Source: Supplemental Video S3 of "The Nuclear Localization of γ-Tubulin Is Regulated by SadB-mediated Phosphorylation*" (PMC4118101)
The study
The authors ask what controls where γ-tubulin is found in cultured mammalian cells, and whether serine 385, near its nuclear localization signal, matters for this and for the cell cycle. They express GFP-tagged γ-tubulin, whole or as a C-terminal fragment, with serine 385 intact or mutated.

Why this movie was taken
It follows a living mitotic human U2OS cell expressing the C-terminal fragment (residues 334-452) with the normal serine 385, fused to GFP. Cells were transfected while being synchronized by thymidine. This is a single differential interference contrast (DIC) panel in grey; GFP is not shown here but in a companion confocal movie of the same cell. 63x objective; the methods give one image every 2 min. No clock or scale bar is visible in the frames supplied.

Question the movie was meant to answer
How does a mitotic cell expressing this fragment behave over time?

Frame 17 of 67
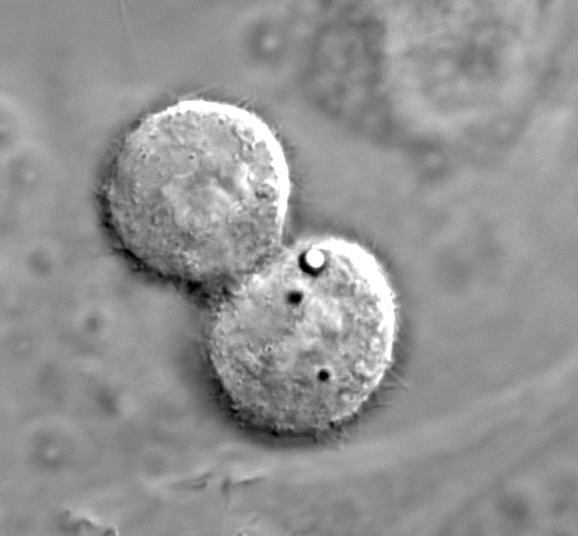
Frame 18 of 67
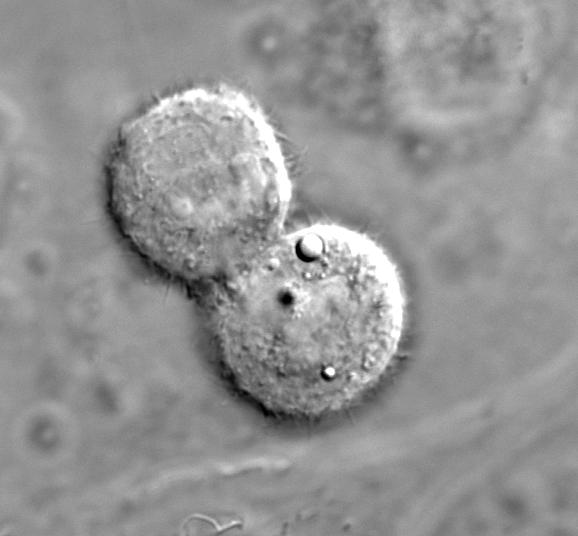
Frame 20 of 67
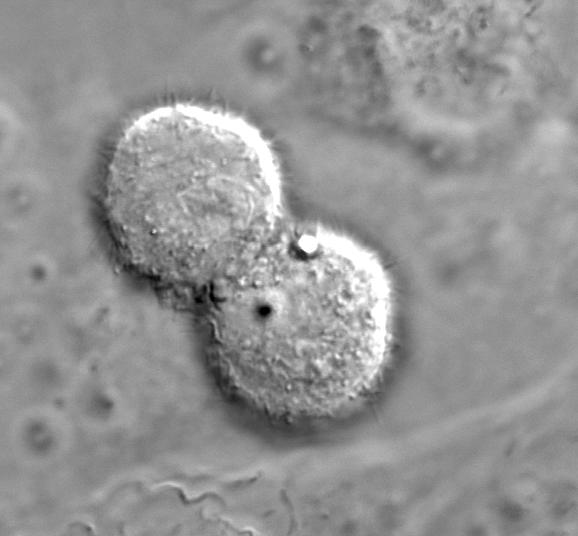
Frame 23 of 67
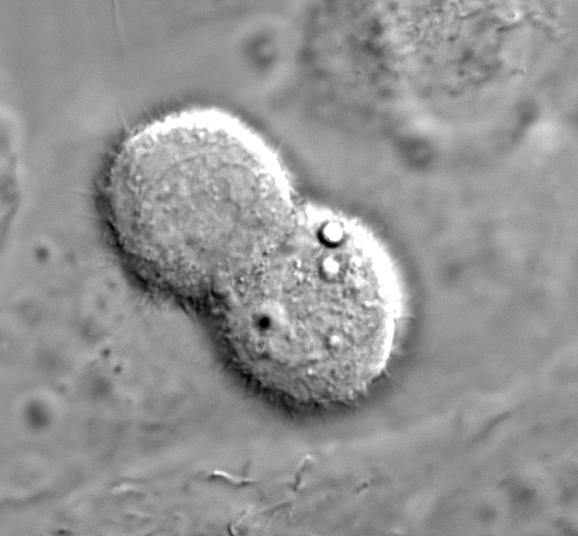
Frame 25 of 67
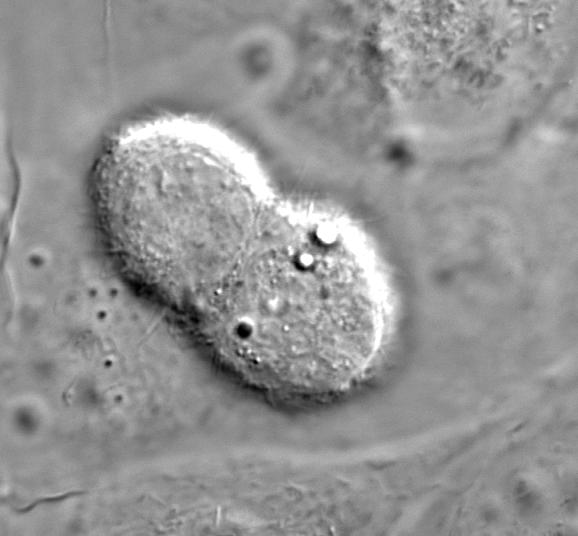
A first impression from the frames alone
The cleft is lost progressively after almost complete furrowing. Frames: the neck is narrow at 14-17. The junction then broadens, the shaded cleft flattens by about 25-27, and the opposite cleft nearly disappears by 37. No DIC gap reopens afterwards. My notes record GFP-filled cytoplasm spanning the junction in the companion movie. Established: a closing furrow normally leaves a thin, stable bridge until abscission, and a ring that loses its midbody anchorage regresses. Inference: this may be furrow regression giving a binucleate cell, or two daughters pressing flat together. The lines across the junction at 25-65 keep the second reading alive, although part of them is nuclear envelope. Any link to the γ-tubulin fragment is unproven in a single cell.

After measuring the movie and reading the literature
Sister cells press together after dividing
In the one filmed cell, the narrow waist formed by division fills out again within about half an hour, most likely because the two sister cells flatten against each other, as a boundary line is seen between them, although rejoining into one cell was not ruled out.

What cannot be tested comes first: the films have no membrane or midbody marker, no bleaching and no later frames. Whether this is one cell or two is inferred, from one cell.

Seen: the cell cleaves at frames 12-14 and the waist then fills out, from about 0.5-0.6 of lobe width at 14-17 to 0.94 at 33. The GFP film of the same cell agrees. The first reader's observation stands.

A regressing furrow should take its membrane with it. Instead, as the notch closes, a line emerges at the junction. With the same angle search for 12 orientations, the junction ranks first in 10 of 12 frames at 30-41, but in only 2 of 12 at 18-29, and some wins are narrow. Part of the line is the envelope of the lower nucleus, though at 33 and 36-37 two lines can be told apart by eye. Granules converge at the lower end of the line; that this marks a bridge is inference. My score is insensitive: it picks out the plain S1 seam in only 2 of 9 frames.

The first reader noted GFP-filled cytoplasm across the junction. The other film tests how much that means. The D385 pair (S1/S2) also broadens its contact; at frames 38-40 and 44 its GFP shows no more dip than inside one cell (0.23-0.29 against 0.23-0.36), although the DIC seam is plain, and at 47-54 a clean gap is present (0.96-1.0). Apparent GFP continuity thus occurs in a pair that is separate. In S3 the junction also lies almost along the DIC shear axis, which hides a membrane.

Against my reading: S3 never shows such a gap before the film ends, its GFP shows no clear dip at 24-36, and GFP threads leave no empty middle band before frame 44. I had earlier overstated the threads, the S1 GFP separation and the line contrast; these are corrected.

I put re-spreading of apposed sisters at 80%, furrow regression at 16%, focus or tilt at 4%. Nothing links the event to the gamma-tubulin fragment: one cell per construct, no GFP-only film.

The paper says such cells 'divided normally'; its supplement gives n = 6 with one shown, and Figs 7 and 8 neither show the contact nor score binucleation. Apparent regression in cells that are still two is described in fibroblasts (PMC5823655), true late regression in hepatocytes (PMC11090133). I see nothing new that the evidence supports.

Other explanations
1. Furrow regression to a binucleate cell, about 16%. For: smooth ellipse by f33, no clear GFP dip at f24-36, no separation by f67 whereas the S1 pair shows a gap. Against: a line is present at f30-41, when regression should have removed the membrane; S1 shows GFP continuity in cells that are separate. Needed test not run: membrane marker or bleaching.
2. Focus or tilt only, about 4%. Against: the outline changes in both channels over many frames; the clear late focus change follows the cleft loss.
3. Caused by the gamma-tubulin fragment: cause untested, one cell per construct and no GFP-only film; contact broadening also occurs in the D385 cell.

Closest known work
Nearest opened: PMC5823655 (passages). Fibroblasts held in late cytokinesis have close nuclei that suggest regression, but most had not regressed and later divided by traction. Same: apparent regression in cells that are still two. Differs: suspension treatment, fibroblasts, bridge markers.
PMC11090133 (passages): human hepatocytes become binucleate by late furrow regression after loss of midbody anchorage, with membrane and tubulin markers. Same: late cleft loss. Differs: there the membrane goes; here a line remains.
PMC2893098 (passages): live epithelial cytokinesis; daughters re-spread, joined by the bridge; follows centrioles, not the contact.
PMC5945921 (passages): GFP-gamma-tubulin 334-449 forms tubular structures in U2OS, so threads are expected.
PMC4538849 (abstract in search only): mitochondria move to the daughter periphery after mitosis; thread identity here is untested.
Left as new: nothing I can support. I opened no paper that measures sister-cell flattening in U2OS; calling it ordinary rests on established knowledge.

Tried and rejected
First line score withdrawn: unequal angle search; replaced by a check. Statement that S1 GFP territories are separate throughout withdrawn: they look continuous at f38-40 and f44. Thread pools as proof of a barrier withdrawn: no empty band before f44, and nuclei occupy it afterwards. S4 dip score not used: best-angle search, threads, S2 results uneven (f42 0.61). GFP outline as neck measure rejected, a bright neighbour enters. DIC kymograph too noisy. Dark GFP band after f40 is not proof of membrane, it lies between GFP-containing nuclei. Line score on S1: first in 2 of 9; earlier version best in 4 of 7.

